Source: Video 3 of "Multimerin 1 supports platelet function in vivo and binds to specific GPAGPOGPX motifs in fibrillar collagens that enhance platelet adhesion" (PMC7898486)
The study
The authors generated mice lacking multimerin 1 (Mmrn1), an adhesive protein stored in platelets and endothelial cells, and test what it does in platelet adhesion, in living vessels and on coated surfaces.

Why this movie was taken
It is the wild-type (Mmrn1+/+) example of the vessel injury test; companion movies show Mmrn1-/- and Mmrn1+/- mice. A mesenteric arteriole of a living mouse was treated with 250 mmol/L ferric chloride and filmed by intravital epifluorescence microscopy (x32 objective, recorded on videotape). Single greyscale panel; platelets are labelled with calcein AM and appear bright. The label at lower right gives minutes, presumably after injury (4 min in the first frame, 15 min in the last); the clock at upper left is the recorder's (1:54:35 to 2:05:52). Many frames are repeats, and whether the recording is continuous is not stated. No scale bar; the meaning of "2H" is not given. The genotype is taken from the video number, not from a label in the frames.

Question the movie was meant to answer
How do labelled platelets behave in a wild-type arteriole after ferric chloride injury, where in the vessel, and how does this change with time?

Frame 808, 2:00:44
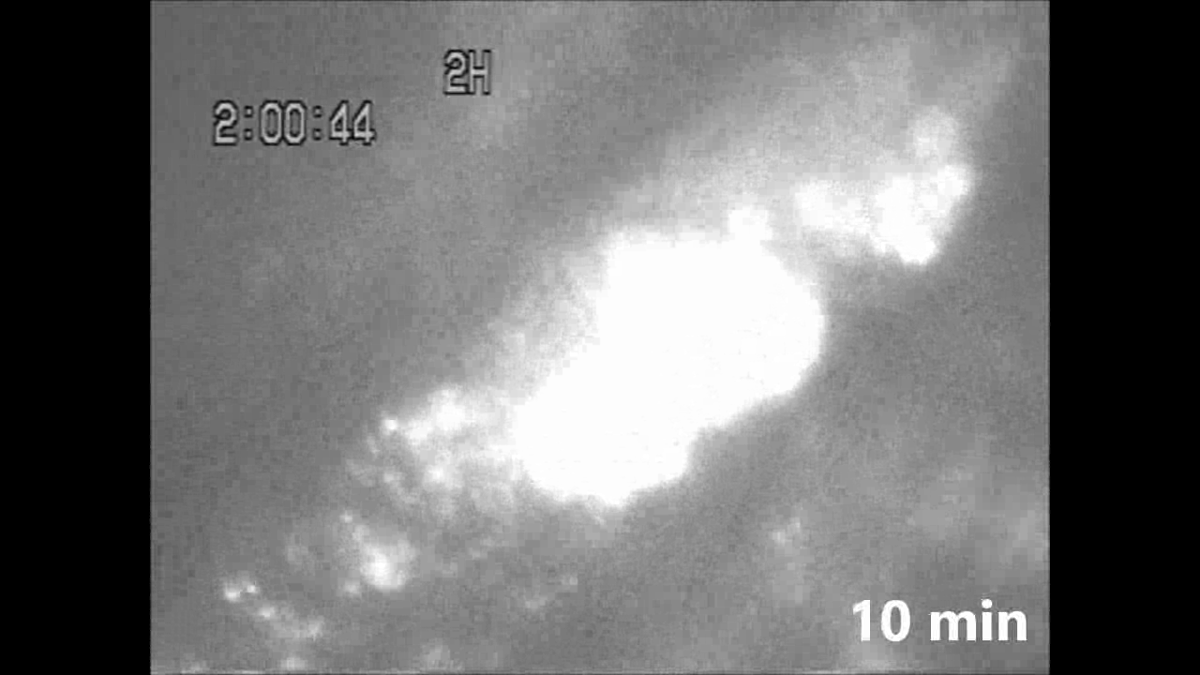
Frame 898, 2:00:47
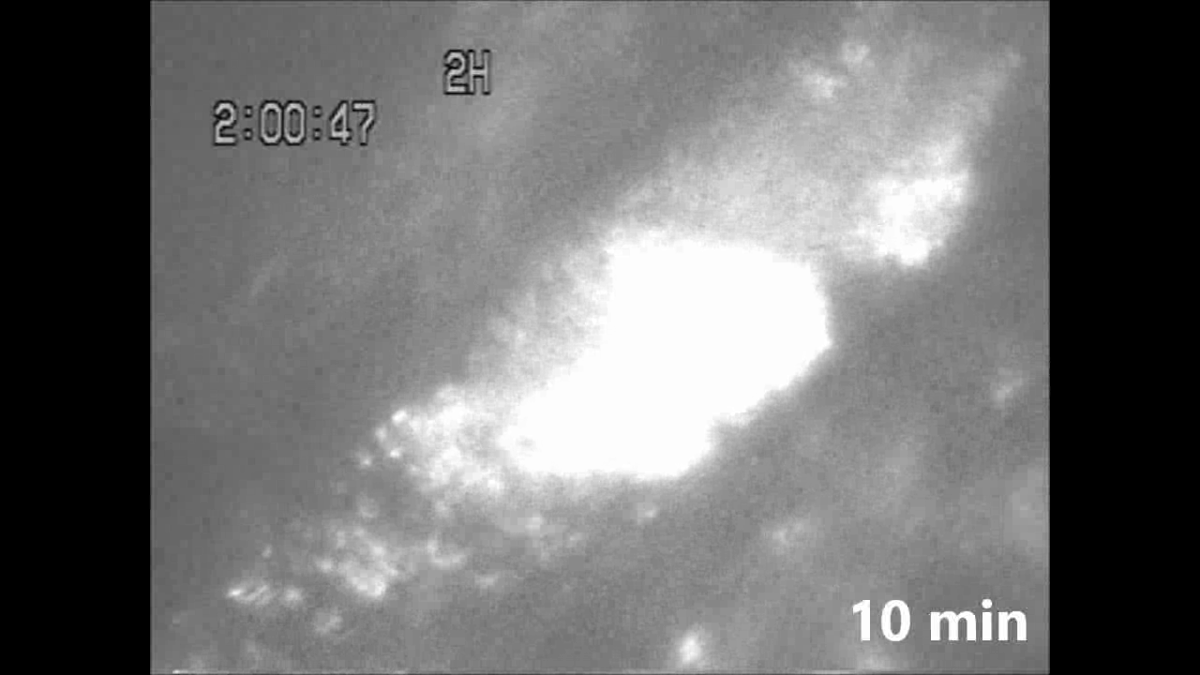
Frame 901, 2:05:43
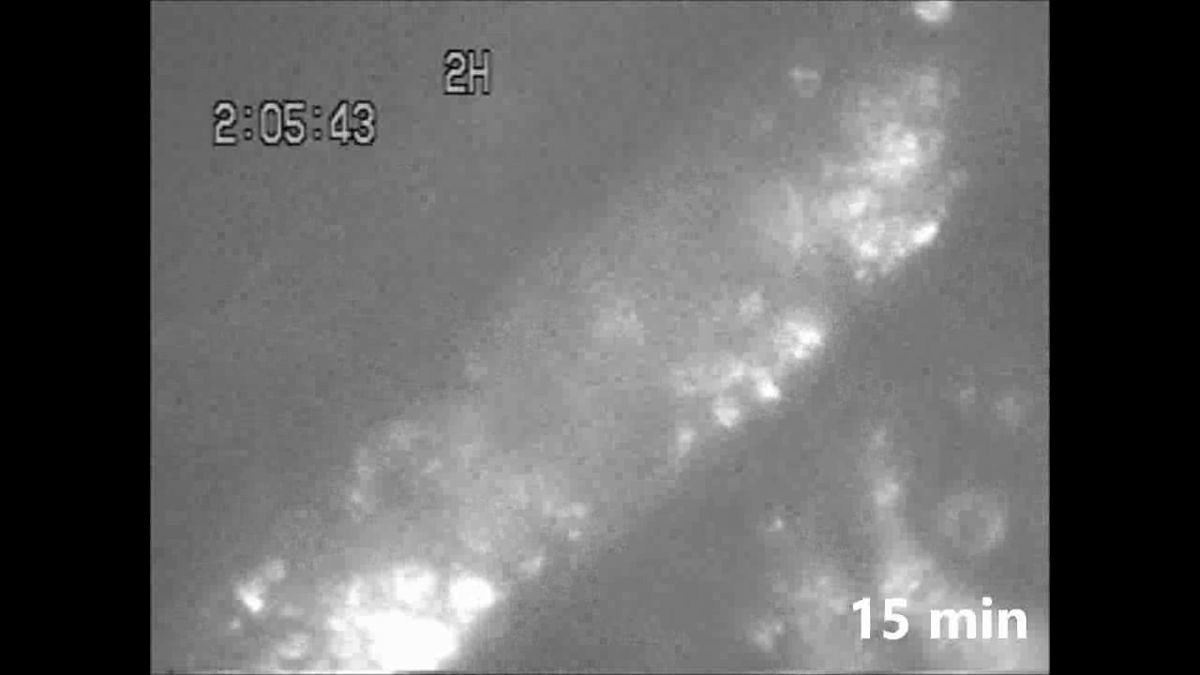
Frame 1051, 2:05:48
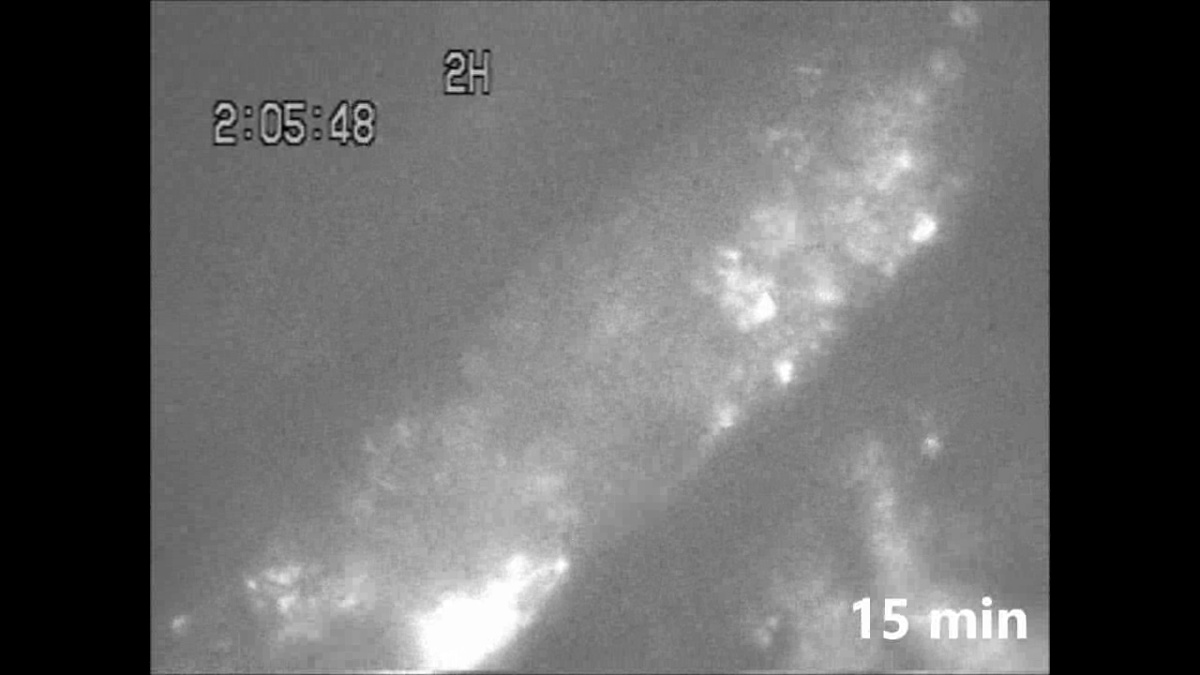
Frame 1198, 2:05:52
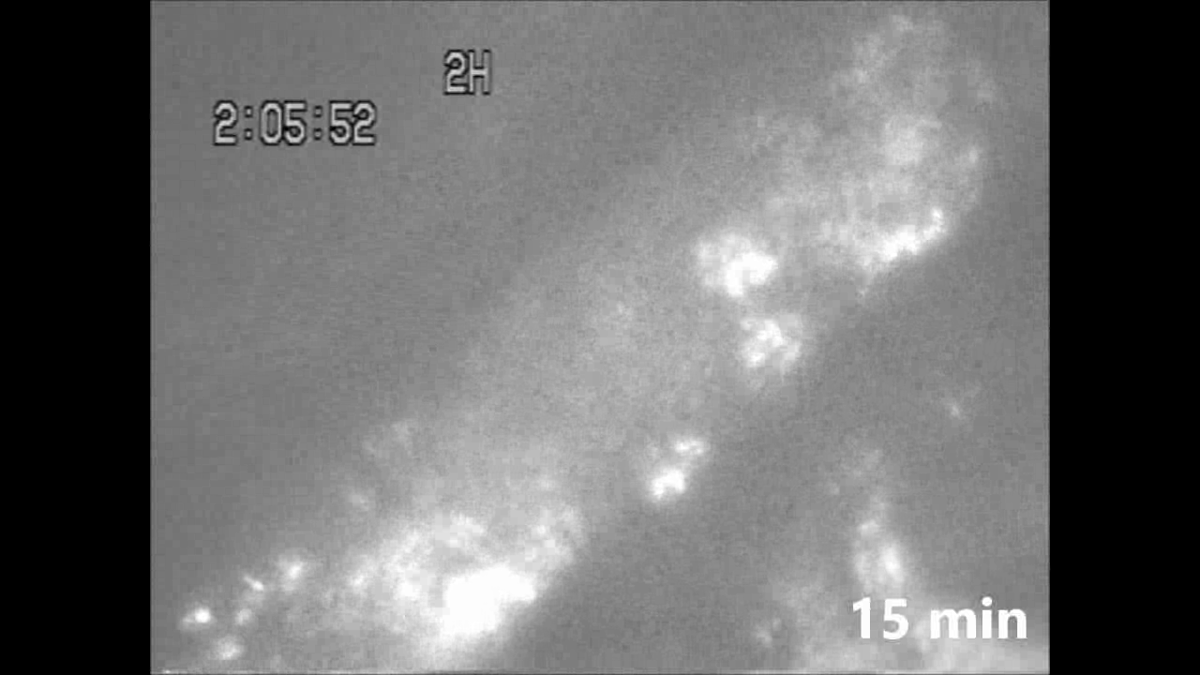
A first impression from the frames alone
A piece of thrombus seems to break off and be recaptured downstream within a fraction of a second. Seen: between 2:05:46 and 2:05:47 the dense mass loses much of its lumen side, while a sizeable multi-grain cluster appears beside the middle row, nearly two vessel widths downstream, and stays to the end. In about the same interval, the bright clump upstream of the mass breaks into fine points. Established: platelet-by-platelet growth is usually gradual, and an embolus usually leaves the field. Inference: the cluster is a shed, already activated aggregate, and downstream deposits act as traps for it. The upstream clump loosening at nearly the same time suggests a shared trigger, such as a flow surge, rather than independent bond failures. No piece is tracked through the jump.

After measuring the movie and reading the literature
Clot fragment breaks loose, may re-stick downstream
In one event in one normal mouse artery, a small clump of platelets at the tip of a clot is seen pulling free, and about a tenth of a second later a clump lodges a little over one vessel width downstream, probably including the same piece although the flight itself was not captured.

The test that would settle this was not run: the flight between frames 1017 and 1019 has no image, because only odd frames were decoded. What follows is one event in one vessel, and I did not count other released pieces, so no recapture rate can be given.

An arterial clot usually sheds pieces that wash away. The reader proposed that here a piece was shed and caught again downstream. The release is real, though of a different piece than claimed. A compact platelet group appears at the downstream tip of the mass around 979-981 and is held for about a second. Between 1011 and 1015 the whole mass slips downstream: its upstream face retreats and its downstream face advances. The tip group is displaced at 1015, free at 1017 and absent at 1019, when a long smear lies beside the middle row. At 1021 a compact cluster is fixed there and the site stays bright to the end. Free piece and smear carry similar signal, 84k and 87k units. The vessel did not move. The claimed lumen-side loss is mostly slip and tip release, and the distance is about 1.3 vessel widths.

Several measurements speak against a simple transfer. The settled cluster carries 1.9 to 3 times the piece's signal. Fourteen other large blob appearances occurred at the site in about 10 s, 4 of which kept at least half their gain, three of those confounded by nearby arrivals. A second lasting arrival, at 1183, had no visible source. I put 0.65 on the piece being part of the cluster, and 0.2 on its being all of it.

The shared trigger is weaker. The upstream clump opens in the same step as the slip, but a bright body is beside it just before, a new grain appears next to it, and the clump changes more at other times. Flow speed and platelet activation were not measured.

The companion movies cannot test repetition: sampled frames show no large mass, and the two files, labelled as different genotypes, share clock times and matching images, so they count as one.

The paper partly has this. It says that in mutants small aggregates dissociated 'without re-associating downstream', implying the wild-type behaviour, but Figure 2 plots only deposition, first thrombus and occlusion. Shedding is well known: a fragment that dislodges, rolls and is carried away is described in Stx8 work, and wash-away in DiYF mice. What is left is one time-resolved release with a probable recapture, of modest interest.

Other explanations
1) Two unrelated events: the piece leaves and another aggregate from upstream or another focal plane lands (about 0.3). For: large visitors at 903, 967, 999, 1015 that did not stay, the 1183 arrival with no visible source, and excess signal. Against: order, place, and low rate of lasting arrivals.
2) Focus change at the site (0.03). Against: neighbouring row stays sharp, cluster appears between samples after a smear. It may still explain later brightening.
3) Stage motion, splice or compression (0.02). Against: no rigid local shift, no splice within the segment. Codec effects were judged by eye only.
4) Lumen face of the mass as the source: not supported; difference images show slip plus tip release, and the second slip (1019-1021) comes after the smear is already at the site.
5) Shared flow surge acting on mass and upstream clump: possible (about 0.3), flow speed not measured. Mass and clump change together at 1013-1015 (z 10.0 and 3.0), though the clump has larger changes at other times (z 4.1 at 1105, 3.8 at 1117); upper wall and downstream end do not change at 1015 (z 0.6, -0.8; upper wall 2.8 at 1021), and a bright body is beside the clump just then.

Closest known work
Nearest: PMC7898486 (source, opened): same movie; names downstream re-association, by its absence in mutants. Left as new here: one time-resolved release with a probable recapture.
PMC4340400 (opened): FeCl3 carotid; a fragment of the thrombus shell dislodges, rolls, detaches and is carried away; embolization counted. Same kind of release; no recapture in the passages read.
PMC5576334 (opened): thrombi in DiYF mice detach and wash away; no re-attachment in the passages read.
PMC9604507 (opened): review of thrombus instability and detachment of loosely held shell platelets; no recapture in the passages read.
Ten searches found no open paper with tracked release and recapture; they cover titles and abstracts of open papers only, so absence is weak evidence.

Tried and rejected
Flow-surge test by regional change: mass, clump and row respond at 1013-1021, wall and downstream end mostly not; not decisive. Signal book-keeping from the mass: rejected, saturated and cut by the frame edge. S1 and S2 as two controls: rejected, they match frame by frame. Second recapture at 1183: an aggregate is added beside the cluster, but no piece is seen leaving the mass. NOT RUN: decoding of even frames; a count of all pieces released from the mass and how many were caught (the recapture rate is unknown); a flow-speed measurement.

